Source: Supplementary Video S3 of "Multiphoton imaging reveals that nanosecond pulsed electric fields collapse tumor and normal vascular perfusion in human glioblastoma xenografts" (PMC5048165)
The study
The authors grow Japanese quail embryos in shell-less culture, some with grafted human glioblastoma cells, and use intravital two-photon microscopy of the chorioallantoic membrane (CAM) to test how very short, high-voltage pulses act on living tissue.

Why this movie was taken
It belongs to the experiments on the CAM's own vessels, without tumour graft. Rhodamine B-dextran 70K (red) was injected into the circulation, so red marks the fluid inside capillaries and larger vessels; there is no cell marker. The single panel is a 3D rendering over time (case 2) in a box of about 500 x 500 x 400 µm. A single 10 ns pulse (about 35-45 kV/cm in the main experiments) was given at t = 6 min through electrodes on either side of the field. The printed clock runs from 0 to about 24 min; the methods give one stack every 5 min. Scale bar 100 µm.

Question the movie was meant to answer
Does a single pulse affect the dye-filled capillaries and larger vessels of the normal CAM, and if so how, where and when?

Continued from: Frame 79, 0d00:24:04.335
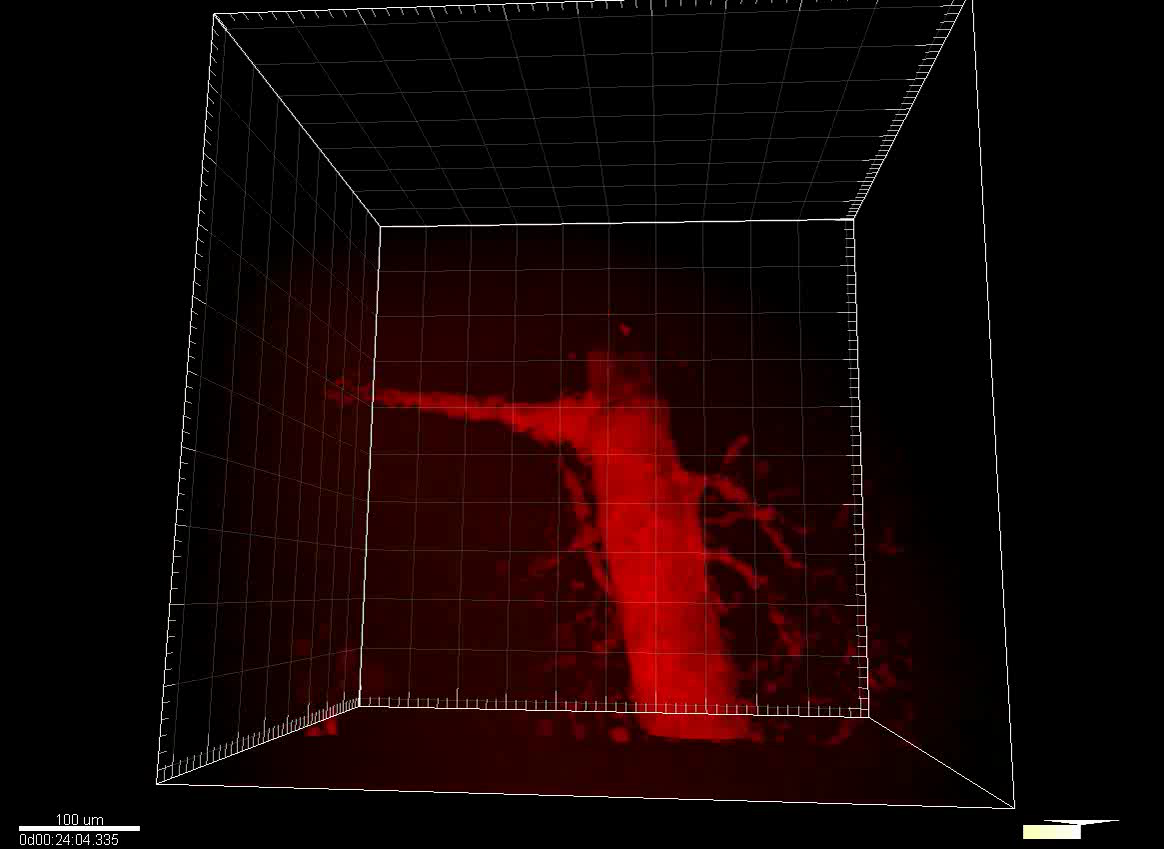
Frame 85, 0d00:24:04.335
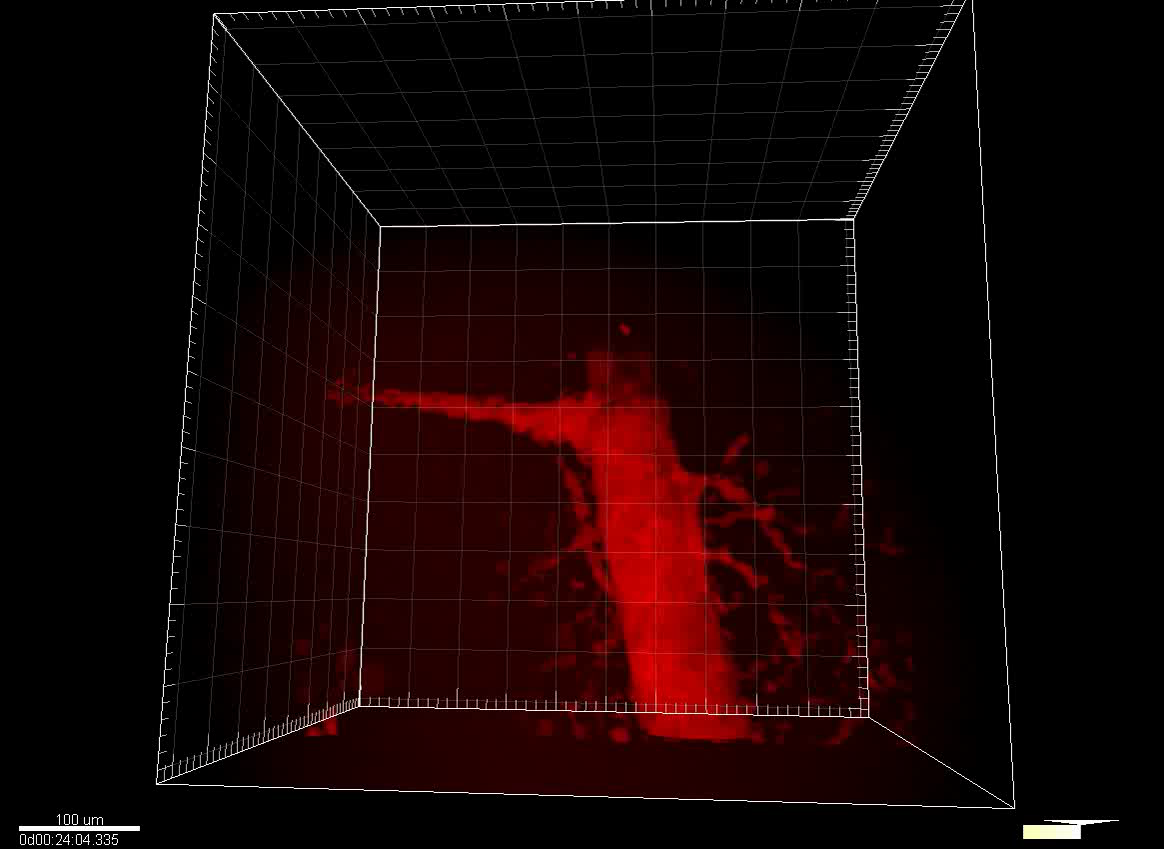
The vessels have not changed further: the clock still reads 24 min 4 s, and the trunk, side branch and scattered capillary remnants are the same stack held on display, so this adds nothing about recovery.

Across the distinct stacks, the trunk and side branch had narrowed by the stack stamped near the scheduled pulse and stayed narrow, while the capillary plexus broke up by the same stack and was nearly empty six minutes later, when the branch at the trunk's far end had also faded from view. That course fits wall contraction cutting capillary inflow, with direct endothelial injury possibly adding to it. Lost dextran shows lost filling, not dead or ruptured endothelium.

With a single baseline stack and no unpulsed bed here, the pulse is the likely trigger, but tissue shift and spontaneous drift are not excluded. Two other pulsed beds in this study also narrowed and lost capillary filling, which strengthens the link to the pulse. Red-cell movement or a wall-cell marker would separate closed, stagnant and injured capillaries.

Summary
The CAM's larger vessels supply and drain a flat capillary plexus where the embryo's blood exchanges gas with the air. Dextran in the plasma shows which lumens are filled. At 0 min the trunk, its branches and the capillary honeycomb were all filled, and the tissue islands were dark. By the stack stamped 6 min 1 s, close to the scheduled pulse, the trunk had lost about a third of its width, the side branch had thinned and the honeycomb had broken into fragments. At 12 min almost all capillary signal was gone, the branch at the trunk's far end had nearly vanished, and a diffuse haze had appeared. At 18 and 24 min the trunk and side branch remained narrow but filled, with only scattered capillary remnants. Smooth muscle contraction probably narrowed the vessels and cut capillary inflow, but low filling pressure or direct endothelial injury could also contribute. Leakage is possible but unproven: the haze was a smooth rounded patch reaching beyond the plexus to the face of the volume, moved from one side of the trunk to the other, and then weakened. In the study's two other pulsed beds extravascular signal kept brightening, and the supplement describes it for those beds but not for this one.

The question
Partly. The trunk and side branch narrowed but stayed filled, a branch at the far end faded from view, and the capillaries lost nearly all their dye. Comparing 0 with 6 min shows the onset throughout the field, and the 12 to 24 min stacks show near-complete capillary loss, worst on the side-branch side, without clear recovery for 18 min. The stacks are about 6 min apart, so the order of constriction and capillary loss is unresolved. The delay after the pulse is also unknown, because the stamp does not say whether the 6 min scan fell wholly after it: another bed had already narrowed at a 5 min 57 s stamp, and a third had not at 6 min 27 s. With one baseline stack, no unpulsed control and progressive tissue shift, causation is likely but not secured, though the other two pulsed beds also constricted and lost capillary filling. The movie cannot tell closed capillaries from stagnant, leaking or dead ones.

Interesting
First, thin branches beside the trunk were hard to trace at 6 min, visible in pieces at 12 min and clear at 18 and 24 min, while the capillaries beyond stayed mostly empty. They may have refilled against a block farther out, or simply become visible as overlying capillary signal vanished or depth changed. Confidence in a distal block is low; red-cell tracking with a smooth-muscle calcium reporter would test it.

Second, capillary loss was more complete on the side-branch side, already at 6 min. The haze does not explain it, because it was stronger on the opposite side at 12 min and on the side-branch side only later. Uneven field strength, dependence on the narrowed branch, or tilt could be responsible. The asymmetry is fairly clear, its cause is not; reversing the electrodes, mapping the field and using a fixed depth reference would help.

Third, the round bright bodies of the baseline were already unrecognisable at 6 min, when a different one stood out on the side-branch side, only to be lost by 12 min. They could be vessels seen end-on that changed with tissue shift, or dye-loaded cells that moved or lysed. Confidence is low; endothelial and phagocyte markers with rapid imaging and a viability dye would distinguish these.

